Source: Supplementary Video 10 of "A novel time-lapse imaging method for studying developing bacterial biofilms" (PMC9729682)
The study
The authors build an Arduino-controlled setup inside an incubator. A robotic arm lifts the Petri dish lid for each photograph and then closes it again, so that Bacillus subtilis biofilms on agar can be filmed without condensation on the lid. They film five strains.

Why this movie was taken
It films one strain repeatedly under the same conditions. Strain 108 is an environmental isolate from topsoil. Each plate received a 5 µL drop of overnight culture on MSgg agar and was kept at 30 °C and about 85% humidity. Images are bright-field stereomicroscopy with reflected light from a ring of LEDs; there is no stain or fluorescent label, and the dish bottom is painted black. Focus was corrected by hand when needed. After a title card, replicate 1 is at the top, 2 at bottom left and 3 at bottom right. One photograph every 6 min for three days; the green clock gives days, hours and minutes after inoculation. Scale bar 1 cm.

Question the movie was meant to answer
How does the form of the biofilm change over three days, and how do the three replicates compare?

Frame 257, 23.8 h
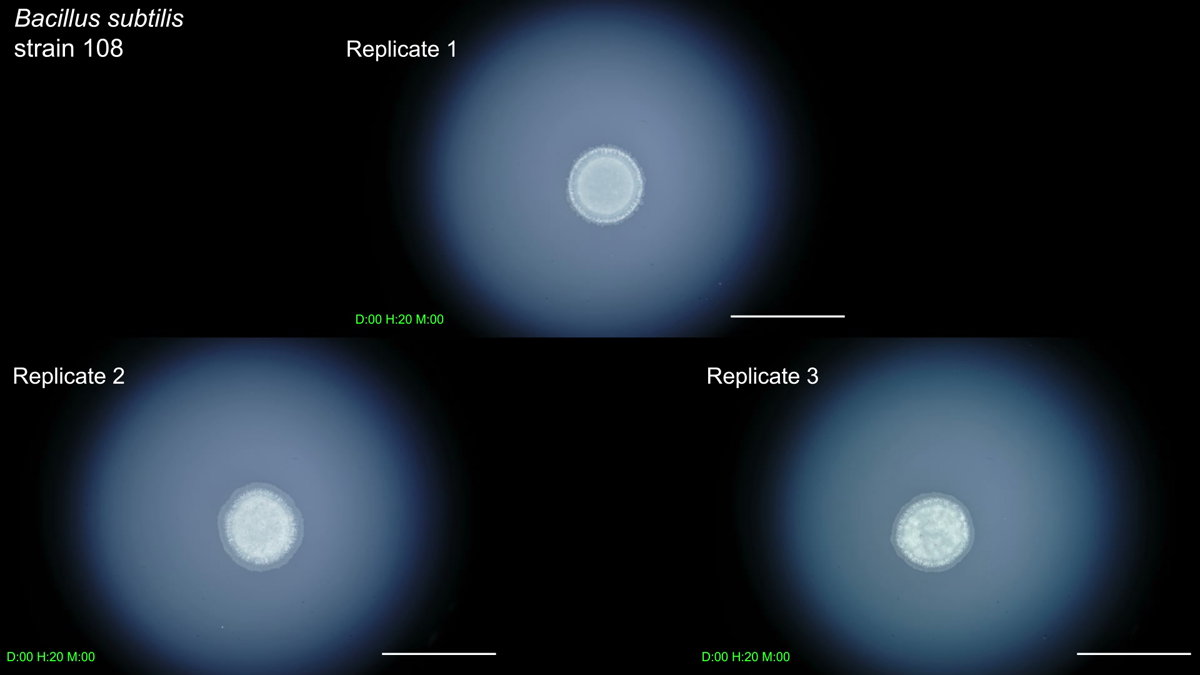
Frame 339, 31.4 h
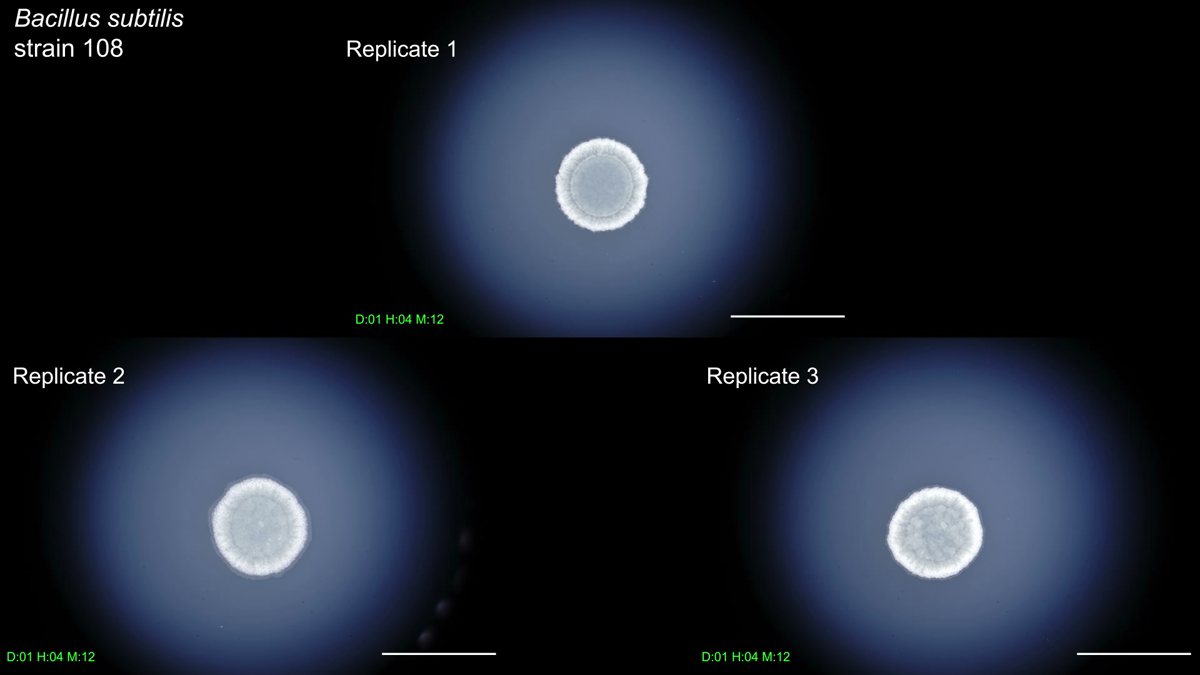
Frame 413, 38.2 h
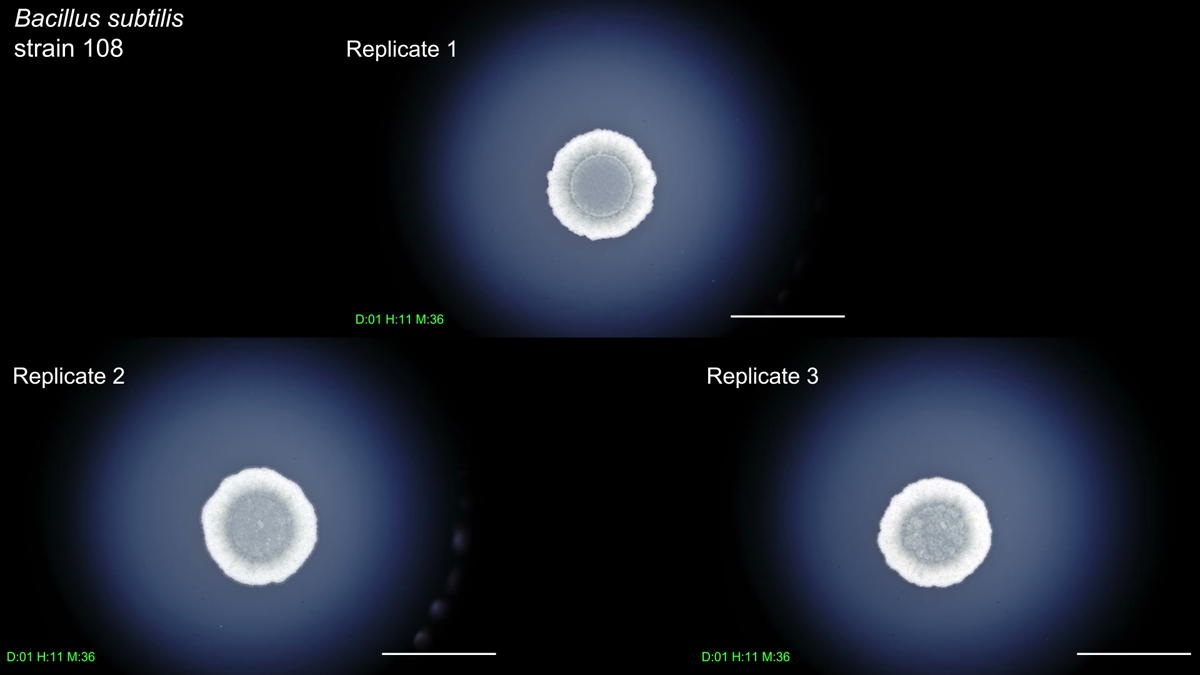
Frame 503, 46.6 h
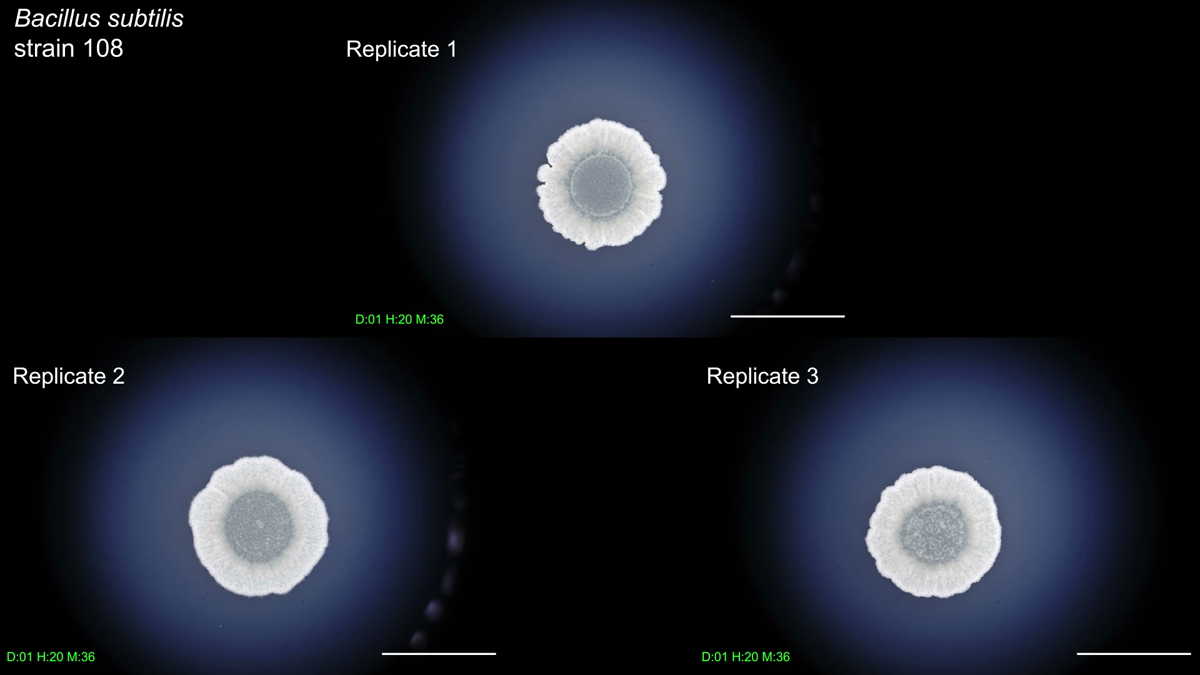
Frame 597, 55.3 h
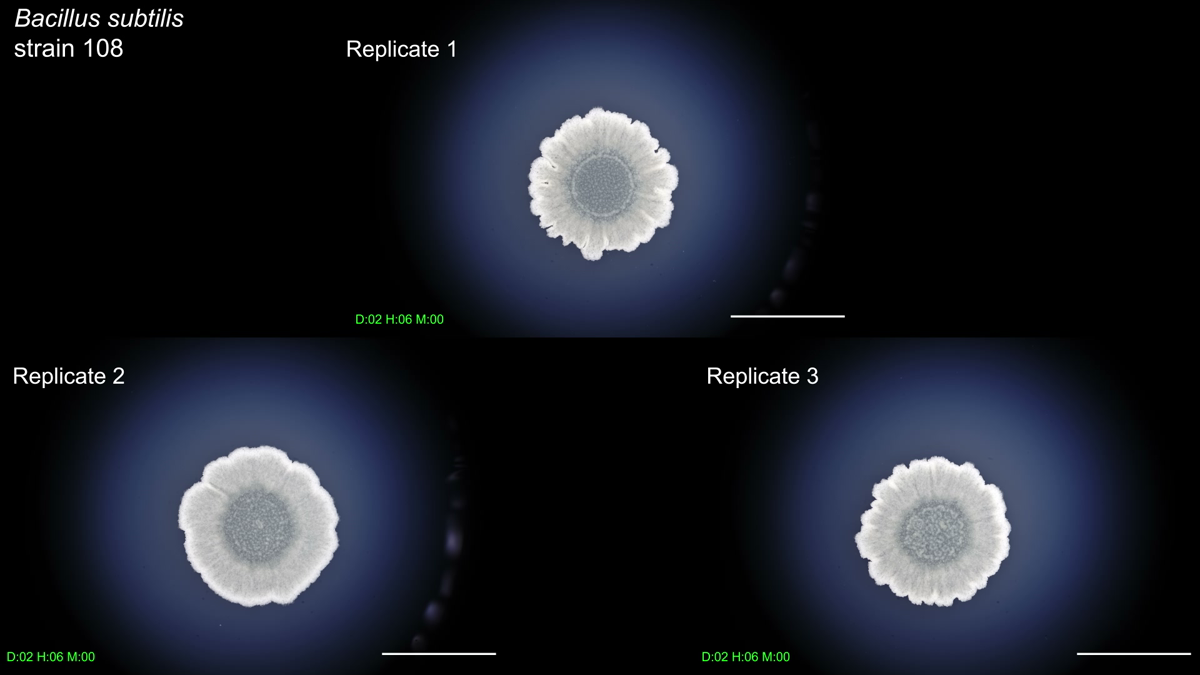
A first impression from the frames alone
Centre and edge mature in different replicate orders, as if on two separate clocks. Centre events run in the order replicate 3, then 2, then 1: opaque patches (about 11 h, 13 h, later and more even) and fine mounds (first in 3, last in 1). Edge events run 1, then 3, then 2: the ring outshines the disc (about 21, 22 and 24 h), the translucent margin is lost, and the front becomes clefted (replicate 2 only at about 56-60 h). A plate that was simply more advanced should lead in both. Inference: founder clumping may time the centre, while whatever shapes the margin times the edge. Only three colonies, and onsets were judged by eye.

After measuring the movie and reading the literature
Founding-cell layout helps reorder three biofilm replicates
In three supposedly identical bacterial colonies the centre turned opaque in one order and the see-through edge was lost in another; how the founding cells had settled tracks the centre's timing in two of the three colonies, while what set the edge's timing could not be tested.

The first reader saw centre events run in the order replicate 3, 2, 1 and edge events 1, 3, 2, and proposed two clocks. The orders are largely real in these three colonies; two clocks are neither required nor excluded. What the claim needs most, altered inocula and more colonies, cannot be had from this movie.

The centre order is firm. Disc brightness passes 1.3 at 13.6, 14.6 and 17.0 h in replicates 3, 2 and 1. Differences are visible hours earlier. Replicate 1 dried as a clean coffee ring with an empty interior until 9-10 h; replicates 2 and 3 carry clumps within the first hour, which grow and fuse. Interior growth becomes visible at 8.0, 8.6 and 10.0 h (3, 2, 1), the same order as opacity in 3 of 3 colonies. Within colonies, places seen first turn opaque first in 2 of 3 (r = 0.82 in replicate 3, 0.71 in replicate 1); replicate 2 shows no such link (0.15) and a weak opposite sign in brightness at 20 h. The pattern lasts to 60 h only in replicate 3. Replicate 1's early rim also waits about 10 h for opacity. So the founder inference is supported, not proven.

The edge group is mixed. "Ring outshines disc" is measured against a disc that is dimmest in replicate 1. Against any common disc replicate 3 leads; replicate 1 never does, though it often precedes replicate 2. Margin loss does run 1, 3, 2 (20.4, 24.2, 29.0 h). Its two parts differ by pair: replicate 2 is late mainly because its translucent front ran 4-5 px ahead, while replicate 1 beats replicate 3 at 20 h partly because its opaque edge is about 1 px ahead. That opaque ring arises near the rim, detached from the disc, which leaves some room for real edge precocity. Clefting follows the same order, with 1 and 3 nearly equal at the strictest solidity level, but 0 of 9 within-colony sector tests tie skirt width to later roughness.

With three colonies, two independent random orders differ five times in six, so the mismatch says little by itself. What sets skirt speed is untested. Video 9 cannot help.

The paper calls the replicates highly comparable and quantifies only replicate 2. The nearest opened work already shows that coffee rings and culture aggregates set where early events begin in B. subtilis colonies (PMC9759580). What is left is a modest new case.

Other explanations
1. Separate centre and edge programmes (about 20%). For: three edge measures run 1, 3, 2; rep 1's opaque speckled ring appears near the rim, detached from the disc by a darker gap, and its opaque edge is about 1 px ahead at 20 h. Against: 3 colonies; two independent random orders differ 5 times in 6; the ring/disc event contains rep 1's dim disc; the edge measures are not independent of one another.
2. Plate differences (moisture, drying, residual liquid) set skirt speed, founding layout only the centre (about 45%, compatible with the best explanation). For: rep 2's front is fastest though its clumps are fewer than rep 3's. Not measurable here.
3. Wide skirt delays clefting (about 20%). For: same order between 3 colonies. Against: 0 of 9 within-colony sector tests significant (rho 0.33 to -0.38, one-sided rotation p >=0.12).
4. Exposure, focus or white balance (below 10% for centre and margin orders). Against: jumps corrected, background normalised, orders hold at several levels. It could alter the ring/disc crossing, where reps 1 and 3 differ by only 0.6 h.
5. One plate simply more advanced in everything (about 5%). Against: centre and margin orders differ.

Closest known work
PMC9759580 (opened in passages), nearest: B. subtilis NCIB 3610 on MSgg; coffee-ring drops start an early event (fluid entry) at high density, spin-coated uniform deposits lose the direction, and aggregates from liquid culture seed local patches. Same: founding density and aggregates set local timing inside the drop. Differs: fluid entry within hours at 38 C. Left as new: opacity over days at 30 C in another isolate, and the differing centre and edge orders in three colonies.
PMC9486643 (opened in passages): coffee ring fills from within while chains spread outward as a monolayer that later thickens. Same: interior filling and edge spreading are distinct phases. Differs: matrix mutants, no replicate orders.
PMC9122948 (opened in passages): random founder positions cause variable outcomes. Differs: two-strain competition.
PMC12934947 (preprint, opened in passages): PGA fluid and EPS gelation, with fluid confined to the edge; a possible skirt mechanism, untested here.
PMC4403855, PMC5374384 (not opened; abstract snippets): sliding at the edge; calcium and expansion.

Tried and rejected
Fixed local-age clock everywhere: fails at rep 1's inner rim (10 h lag) and outside the disc, where lag falls outward from 4-6 h to 1-4 h. Margin order as skirt width alone: rejected for rep 1 against rep 3, where the opaque edge also contributes. Ring-over-disc crossing as a clean edge marker: rejected by swapping discs. Raw block correlations of first-visible and opaque time were high in 3 of 3 (0.80, 0.73, 0.86), but after removing the radial mean only 2 of 3 survive. Fixed-centre ring trace: false drop in rep 1 at 21 h from an image shift. Skirt width as a local cause of smooth edges: not supported. Video 9 as control: other strains, single colonies. Opacity onset searched only after 12.2 h, so rep 3's earliest patches are truncated. Front masks after about 62 h were not used. A check failed and was rerun as a check.

